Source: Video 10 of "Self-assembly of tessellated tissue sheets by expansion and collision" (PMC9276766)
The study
The authors seed separate epithelial monolayers in cut silicone stencils on collagen-coated plastic, remove the stencils, and film the tissues for 2-3 days. They also simulate tissue shapes with a simple model in which free edges move outward at a set speed and stop on contact with another tissue.

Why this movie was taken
It tests the model as a design tool on an array of rectangular tissues. All are untreated wild-type MDCK-2 dog kidney cells; green and magenta are membrane dyes that only mark which tissue a cell was seeded in, not different cell types. The dye dilutes as cells divide and spread, so dim areas are not necessarily cell-free. White lines ("Goal") are an overlay: the final tissue boundaries predicted by the model. Single panel, stitched 4x fluorescence images. The printed clock runs from 0 to 4320 min (72 h), about 20 min per frame; imaging began about 30 min after stencil removal. Scale bar 1000 µm.

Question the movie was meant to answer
How does the area covered by each tissue change over time, and how does it compare with the drawn lines?

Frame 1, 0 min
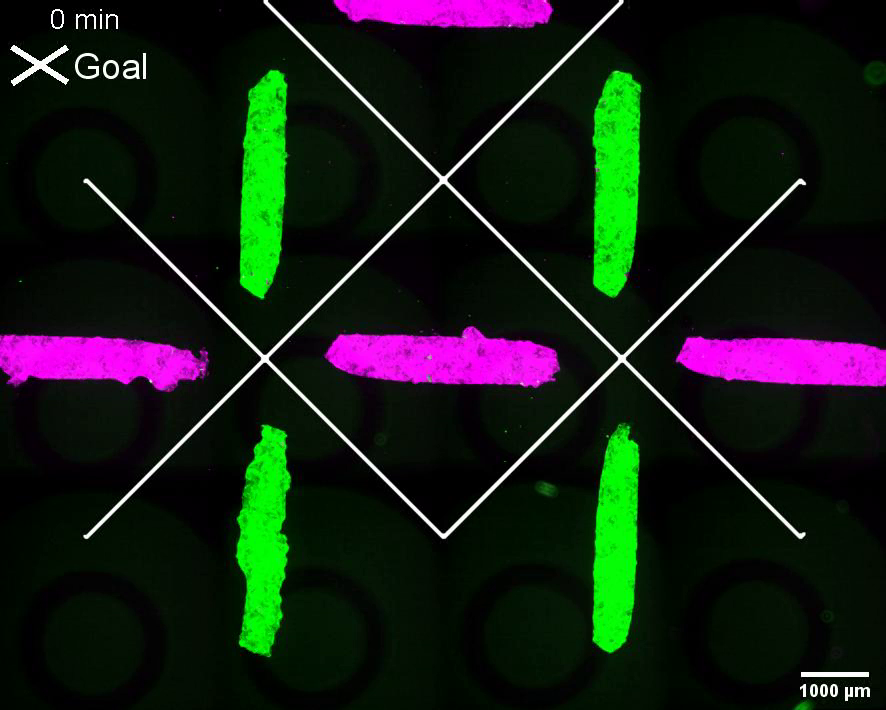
Each rectangle is a confluent sheet of MDCK kidney epithelial cells, joined by E-cadherin junctions and gripping collagen through integrins. In such sheets, removing a barrier typically makes edge cells extend lamellipodia into free space and crawl outward; cells behind them also generate traction, while spreading and division supply the added area. When two fronts meet, crawling is usually blocked by contact and new junctions can form. The experiment asks whether those simple rules, steady advance and stop on contact, are enough to predict how an array of identical cells partitions a surface. The two dyes record only tissue of origin.

About half an hour after release, the tissues are still separate and largely keep their stencil shapes, roughly 0.65 mm wide and 3.3 mm long, with no obvious multicellular fingers at this magnification. The bump on the central tissue and the ragged ends of some neighbours probably reflect imperfect stencil edges or removal rather than migration. Dense, bright dye fits freshly seeded, little-diluted cells. The central tissue's ends lie just under 1 mm from the predicted corners, but its long sides must advance about 2.3 mm to reach the farthest one, so its narrow strip must become a diamond through unequal travel before contact.

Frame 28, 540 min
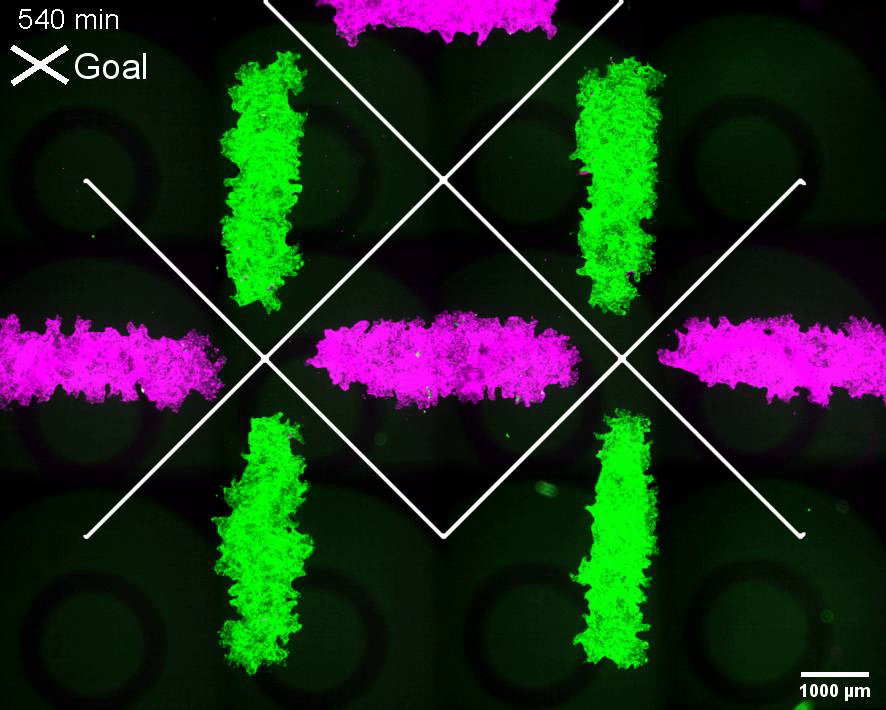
The sheets have switched from confined monolayers to collectively migrating tissues. Edges barely move in the first 80 min, probably while border cells polarise and build lamellipodia. Short protrusions appear by about 180 min, and by 280 min multicellular fingers line nearly every margin, though the lower-right tissue roughens later. In MDCK sheets, such fingers are typically led by spread leader cells pulling followers through cadherin junctions.

The central tissue's sides and ends have each advanced about 0.25-0.3 mm, averaging just under 30 µm/h. This near-uniform outward speed, as the model assumes, widens the strip by about 70% but lengthens it by only about 17%. Its area has grown by about 85% in 9 h. A 16 h doubling time, the value used to model freely expanding MDCK sheets elsewhere [PMC7498264], would give only about 50%, so cell spreading likely contributes; the mottled, dimmer interior dye fits thinning cells. The seeding bump has merged into the fingered margin. No tissues have met, and the central tissue's tips remain about 0.6 mm from their predicted corners, so contact arrest is still untested.

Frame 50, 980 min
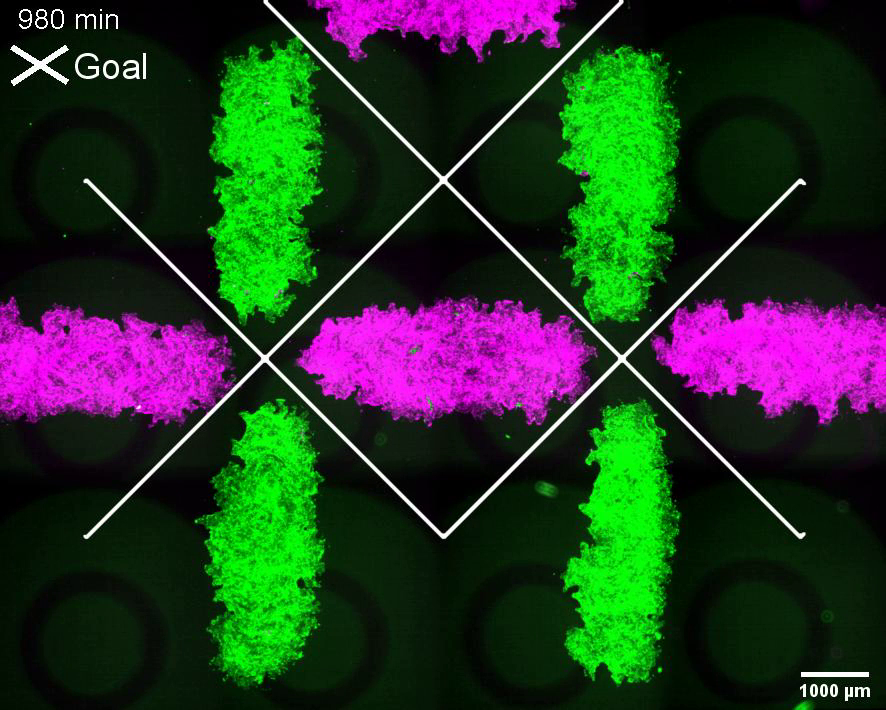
The sheets keep migrating into free collagen at much the same pace, and none has met a neighbour. The central tissue's long sides gain roughly 0.2-0.25 mm in 7.3 h, close to 30 µm/h, so its area grows only about 40-45%, against about 85% in the previous interval. A steady edge speed explains this without any loss of motility, because the same advance adds proportionally less to a larger tissue. Division could now supply much of the new area; patchier, dimmer dye fits both division and spreading, but cannot separate them.

Uniform speed holds only roughly. Several narrow ends advance just 0.1-0.2 mm, and the lower-right tissue's smoother outer flank gains nearly 0.3 mm, about twice its ragged inner flank. Freely expanding MDCK ellipses likewise advance more slowly at their tightly curved ends [PMC7498264]. Local differences in cell density or leader-cell activity may also be responsible. The central tips are now about 0.4-0.5 mm from their predicted corners, and the sides still 1.7 mm from theirs, so the ends should make contact first.

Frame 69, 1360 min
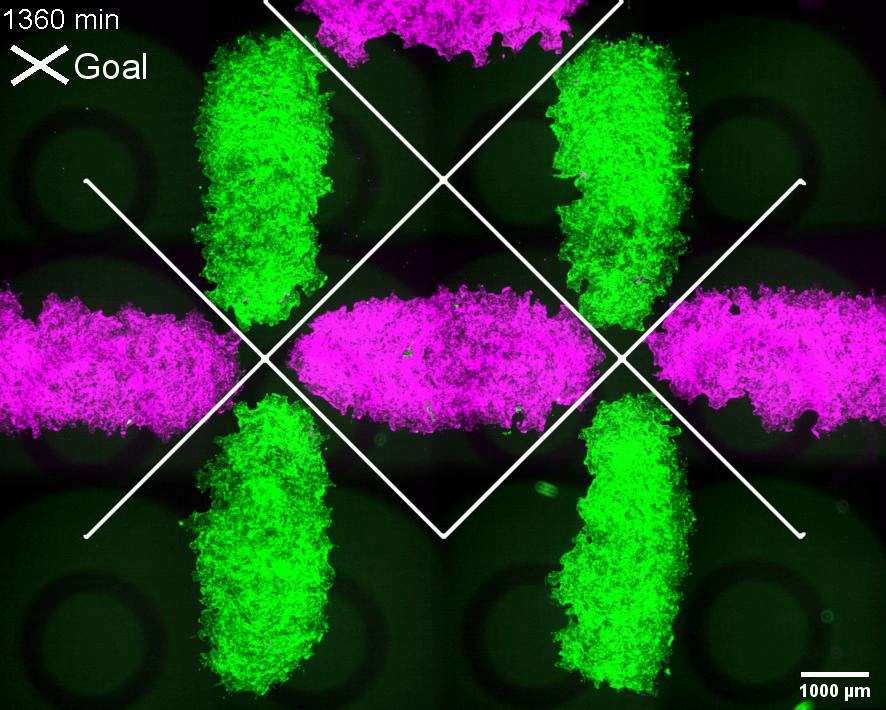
The sheets are still advancing into open collagen, and the first contact between tissues is just being made. A finger from the left-hand tissue crosses its predicted line and reaches the lower-left tissue's shoulder, leaving no resolvable gap. The central tissue's long sides gain about 0.2 mm in 6.3 h, holding near 30 µm/h, while its tips gain only about 0.12 mm, nearer 20 µm/h. Its area grows by roughly a quarter, a rate that division could probably supply much of, with continued spreading.

Fingers are also joining sideways: a deep cleft in the upper-left tissue's outer flank closes, and the right-hand tissue encloses a small gap behind its margin. Cadherin junctions probably reseal cells there as neighbouring fingers touch.

The earlier forecast needs refining: the shoulders beside each tip, rather than the tips themselves, meet first. Several other shoulders already reach the predicted lines and lie close to neighbouring tissues, while the central tips remain about 0.25-0.35 mm from their corners and the sides about 1.6 mm. One touching finger is too little, and too recent, to test whether contact arrests a front.

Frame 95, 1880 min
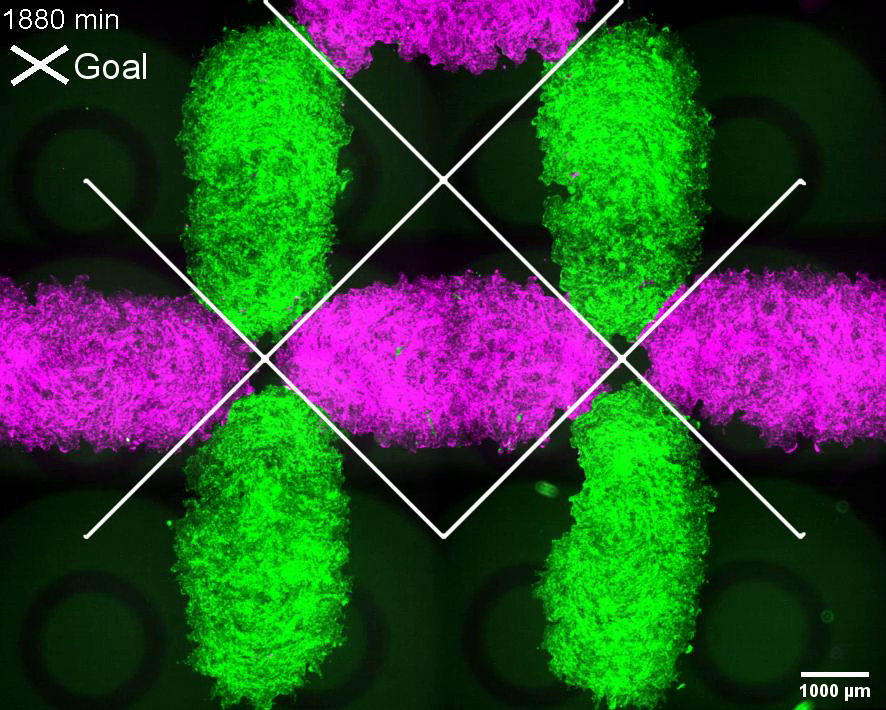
The sheets have begun to collide, and blocked edges now coexist with free ones. Shoulders meet before tips. The first contacts, left-hand with lower-left and right-hand with upper-right, spread from about 1400 to 1600 min. The top tissue's corners meet both upper tissues by about 1700 min, and by 1880 min several pairs abut beside both junctions. The two dyes stay largely separate at these seams, which mostly follow the predicted lines, supporting stop on contact. Overstep of about 0.1-0.2 mm is local: the left-hand tissue toward the lower-left, the central toward the lower-right and the right-hand toward the upper-right. Late arrival of ragged neighbours probably explains some of it, since the lower-right tissue's inner flank has been among the slowest. Whether cadherin junctions have formed across the seams cannot be seen.

The central tissue's free sides gain about 0.25 mm in 8.7 h, near 30 µm/h, so collision does not halt the whole sheet. Its tips gain only about 0.1 mm, leaving four-sided gaps at the corners, though thin, dye-poor cells could already occupy their rims. Total area grows by about a quarter. The right-hand tissue's enclosed hole and marginal notches have largely filled, probably by continued crawling and resealing.

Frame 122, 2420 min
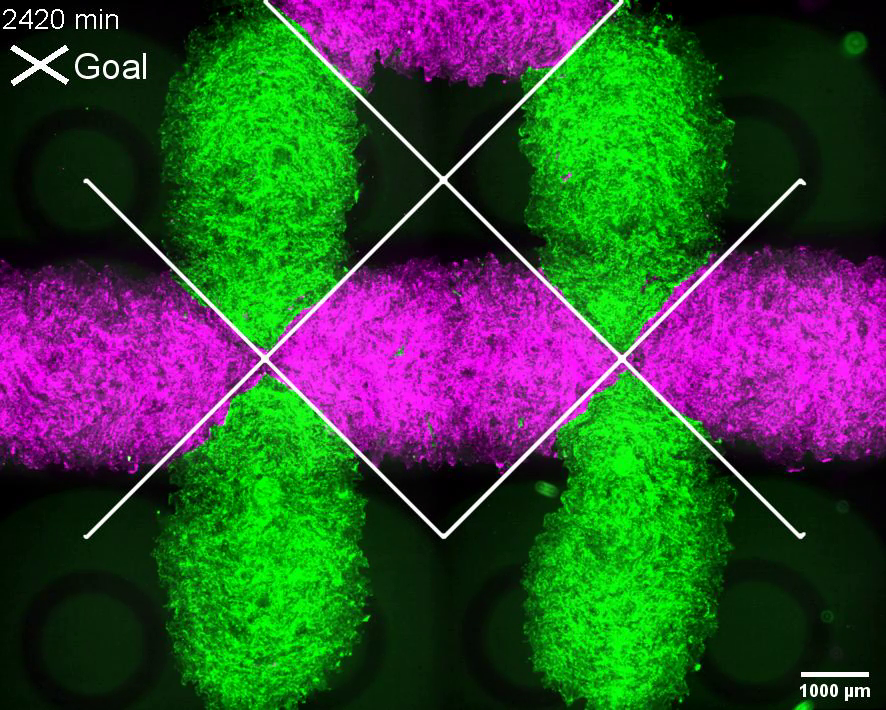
The collision zone is sealing while the outer fronts keep crawling. Cells close both corner gaps, the left-hand one by about 2160-2240 min and the right-hand one largely by 2420 min. The last space is taken mostly by the left-hand, central and right-hand tissues, whose like-dyed cells merge across each corner, so the lower tissues' tips stop about 0.15-0.2 mm short and never touch the upper ones. The contact seams lengthen outward like closing zips, each newly touching stretch probably switching from free edge to blocked edge.

The seams mostly follow the predicted lines and stay sharp, but contact has not frozen them. The central tissue slides up to about 0.08 mm into the upper-left tissue along one stretch, while it gives back 0.03-0.08 mm to the lower-right tissue, and the left-hand tissue gives back a similar amount to the lower-left. Crawling is therefore arrested without full mechanical balance; small local differences in cell density or pressure could drive the slip, though neither is measured here.

The central tissue's free sides gain about 0.2-0.25 mm in 9 h, near 25 µm/h, while its tips have run out of space. Its area therefore grows only about a sixth. Its sides remain about 1.1 mm from the far corners. The top tissue's free edge advances about 0.2 mm.

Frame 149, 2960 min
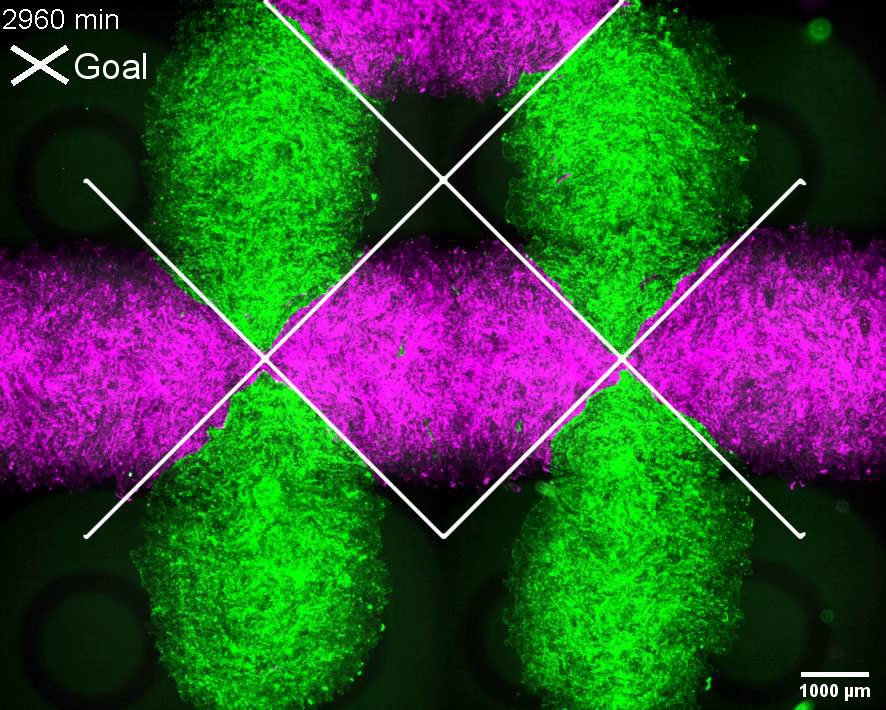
The array is now mostly zipping shut: free edges keep crawling while established seams slip slightly and then settle. The central tissue's long sides gain about 0.2-0.3 mm in 9 h, roughly 20-30 µm/h, and most flanks of its neighbours advance 0.25-0.35 mm. The fronts have therefore not clearly slowed after two days. Behind them the sheets are quietening: dye texture in the cores of the central and upper tissues drifts at only about 5-7 µm/h, half its speed in the previous interval, as expected if crowded core cells lose motility.

The central area nonetheless grows only about a tenth. As seams lengthen along the converging predicted lines, each free side shortens from roughly 2.4 to 1.8 mm, leaving fewer cells at the advancing edge. Geometry alone explains the slowdown, and division could probably supply this modest gain. The tissue now covers about 90% of its predicted diamond, with its sides still 0.8-0.9 mm from the far corners.

The top tissue's ragged notch beside the upper-left tissue has filled, evening its front. The seams still creep in both directions: the central tissue pushes another 0.05-0.08 mm into the upper-left tissue, yet gives back about 0.05-0.08 mm along parts of the lower-right seam. Contact arrest holds to within about a tenth of a millimetre per interval.

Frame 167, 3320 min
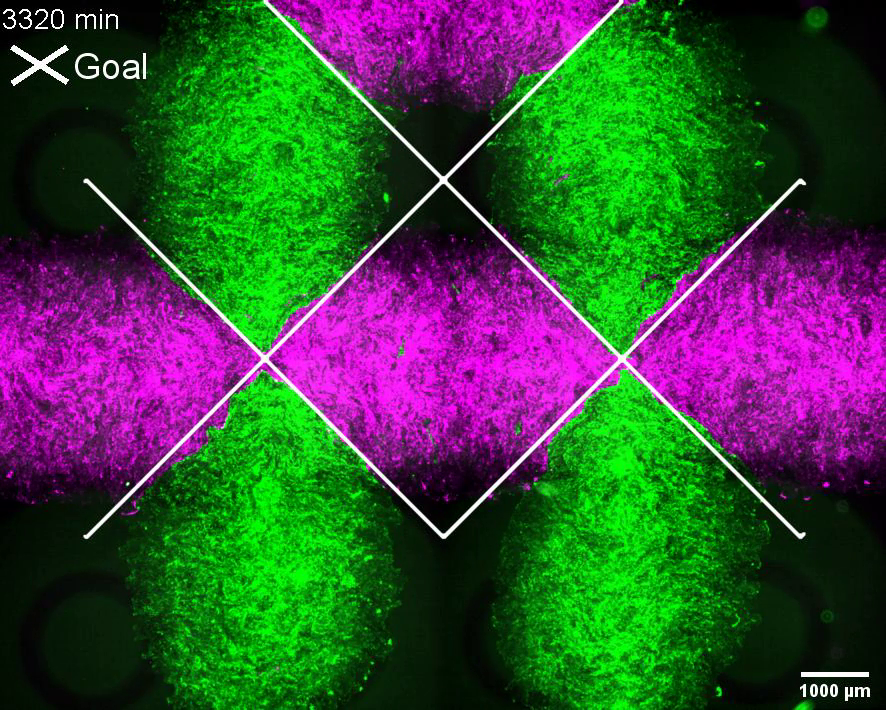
Blocked seams hold while the remaining free fronts keep crawling, so the tissues go on zipping together toward the far corners. The central tissue's long sides gain roughly 0.17-0.2 mm in 6 h, still near 30 µm/h, and its neighbours' flanks and the top tissue's edge advance about 0.1-0.25 mm. Motion is now largely confined to the outer part of each sheet: core dye texture drifts at only 2-3 µm/h. The central area grows only about 4-5%, because each free side has shortened to roughly 1.2-1.3 mm. The tissue now covers about 94% of its predicted diamond, with its sides about 0.6-0.7 mm from the far corners.

Dye-poor bands have deepened along the central and flanking tissues' free margins, with scattered bright cells at the outermost edge. Front cells are probably more spread, and perhaps have divided more, than the bright core, so dye alone may slightly underestimate coverage.

Most older seams have stopped slipping. The central tissue's bulge into the upper-left tissue and the right-hand tissue's narrow strip beyond its line shift by no more than about 0.02 mm, except close to the still-closing ends. The halt comes as the cores quieten, so rising density may be jamming both sides, though density is not measured here.

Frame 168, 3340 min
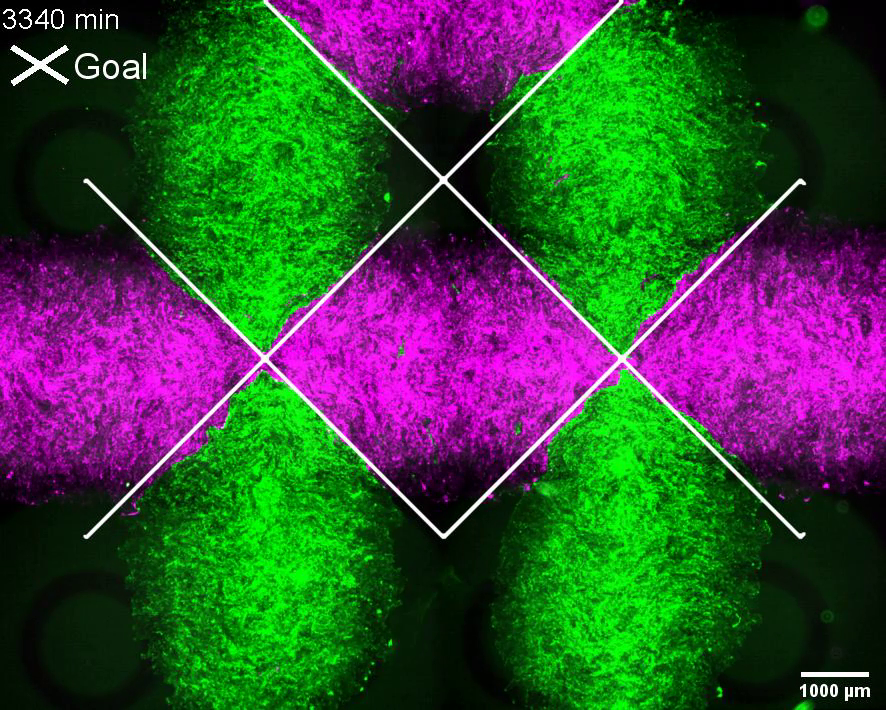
The sheets show no resolvable change over these 20 minutes, as expected for fronts crawling near 30 µm/h: they should advance only about 10 µm, less than one cell width and below what this magnification can show. The central tissue's free sides, the flanks around the remaining gaps and the overstepped seams all hold their positions. This interval therefore neither shows that migration has stopped nor tests contact arrest further, and the central tissue's coverage of its predicted diamond stays at about 94%.

The dye-poor band behind the central tissue's upper front also keeps its dye signal, within a few per cent. What changes is illumination or background: much of the empty collagen between the upper tissues loses about half its faint glow, and the tissue core dims by about 3%, with no movement to match. Cells cannot gain or lose membrane dye that evenly in 20 minutes. The dim band therefore still fits spread or much-divided front cells, but small brightness steps say nothing about either.

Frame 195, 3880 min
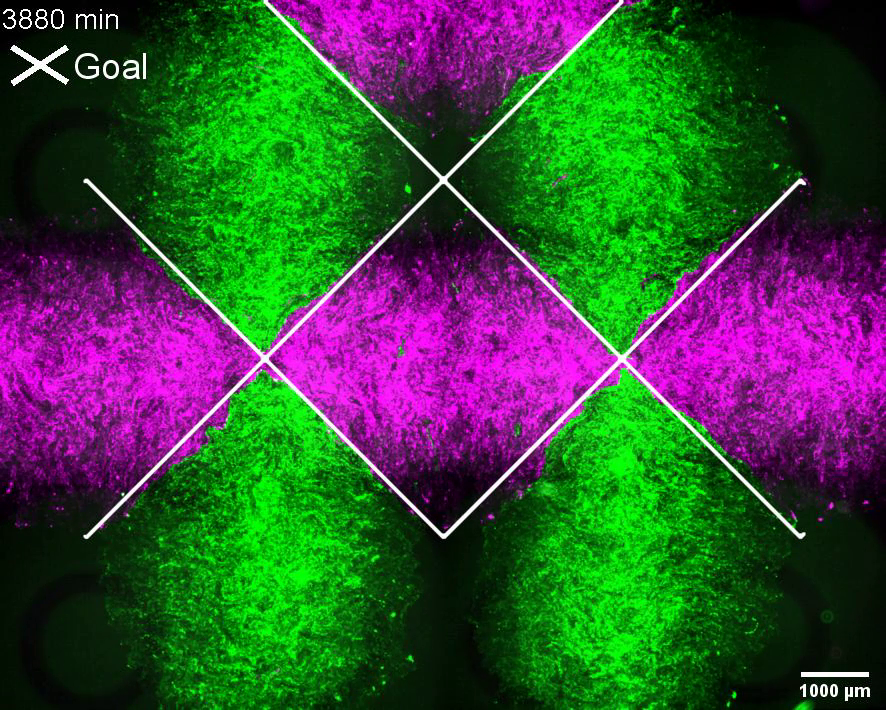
The tissues keep crawling into the last open collagen, with no sign that their fronts tire after almost 65 h. A bright cell or cluster on the upper-left tissue's inner margin travels about 0.3 mm in 9 h at a steady pace, roughly 35 µm/h, and the faint edge beside it moves equally far. That argues for real forward transport rather than dye simply becoming visible. Most other free flanks gain 0.2-0.3 mm. The cores, by contrast, are now almost still: their dye texture drifts at about 1 µm/h, too slow to tell from no motion, so edge cells migrate on without visible flow behind them.

The central tissue's two fronts advance similarly, but its area grows only about 3%, to roughly 97% of the predicted diamond. Each free side is now well under 1.2 mm, so few cells remain at an open edge. About 0.3-0.5 mm is left to the far corners, where four tissues converge without yet meeting.

The dim flanks widen, probably through continued spreading and division. Older seams hold their offsets, while the right-hand tissue carries its overstep outward along the newly formed seam, where early arrival is the simplest explanation.

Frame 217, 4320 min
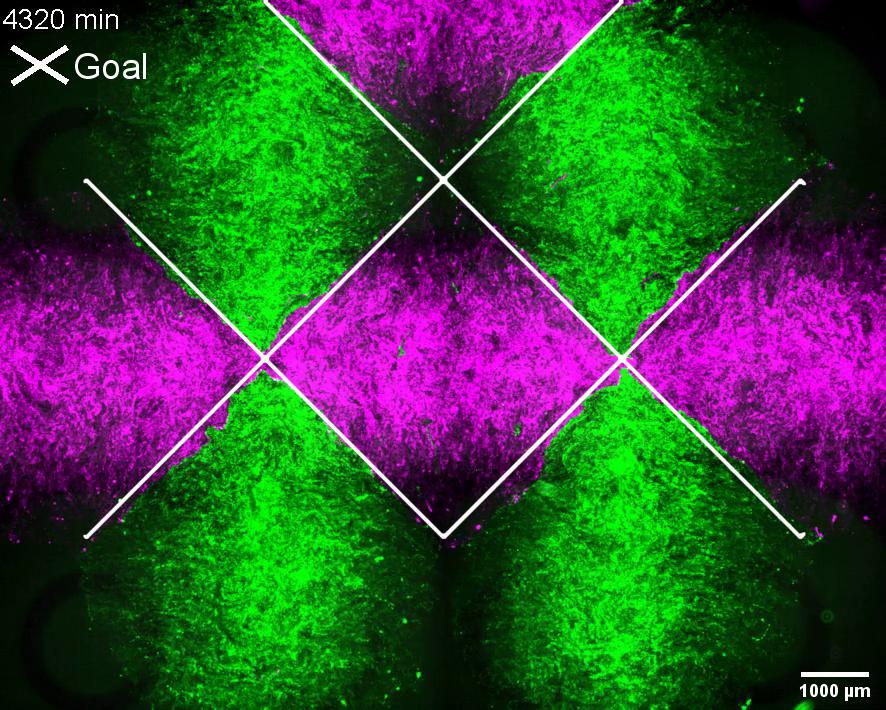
The central tissue has almost run out of open border, so its partition is nearly complete. Its fronts reach or closely approach both far corners, with bright cells just past the lower one. Its area gains only about 1-2%, and it covers roughly 98-99% of the predicted diamond. Dim dye leaves it unclear whether the last upper gap has sealed. The slit between the lower pair has narrowed from about 0.8 to 0.2 mm but still looks open.

Motility itself persists: bright cells on the upper-right tissue's free outer flank travel about 0.3 mm in 7.3 h, near 40 µm/h. The tracked cluster nearing the upper corner covers only about 0.2 mm, 25-30 µm/h. This could be local variation, and does not show that cells sense neighbours before contact.

Older seams hold their offsets. A few of the right-hand tissue's cells run past the line's end, so overstep still grows where space is open. Because the central tissue also lies beyond its lines along three of its four seams, its total area probably ends about 5% above the predicted diamond. Steady advance and arrest on contact thus predict the partition closely, with errors left both by uneven arrival and by the limited sliding of seams after contact.

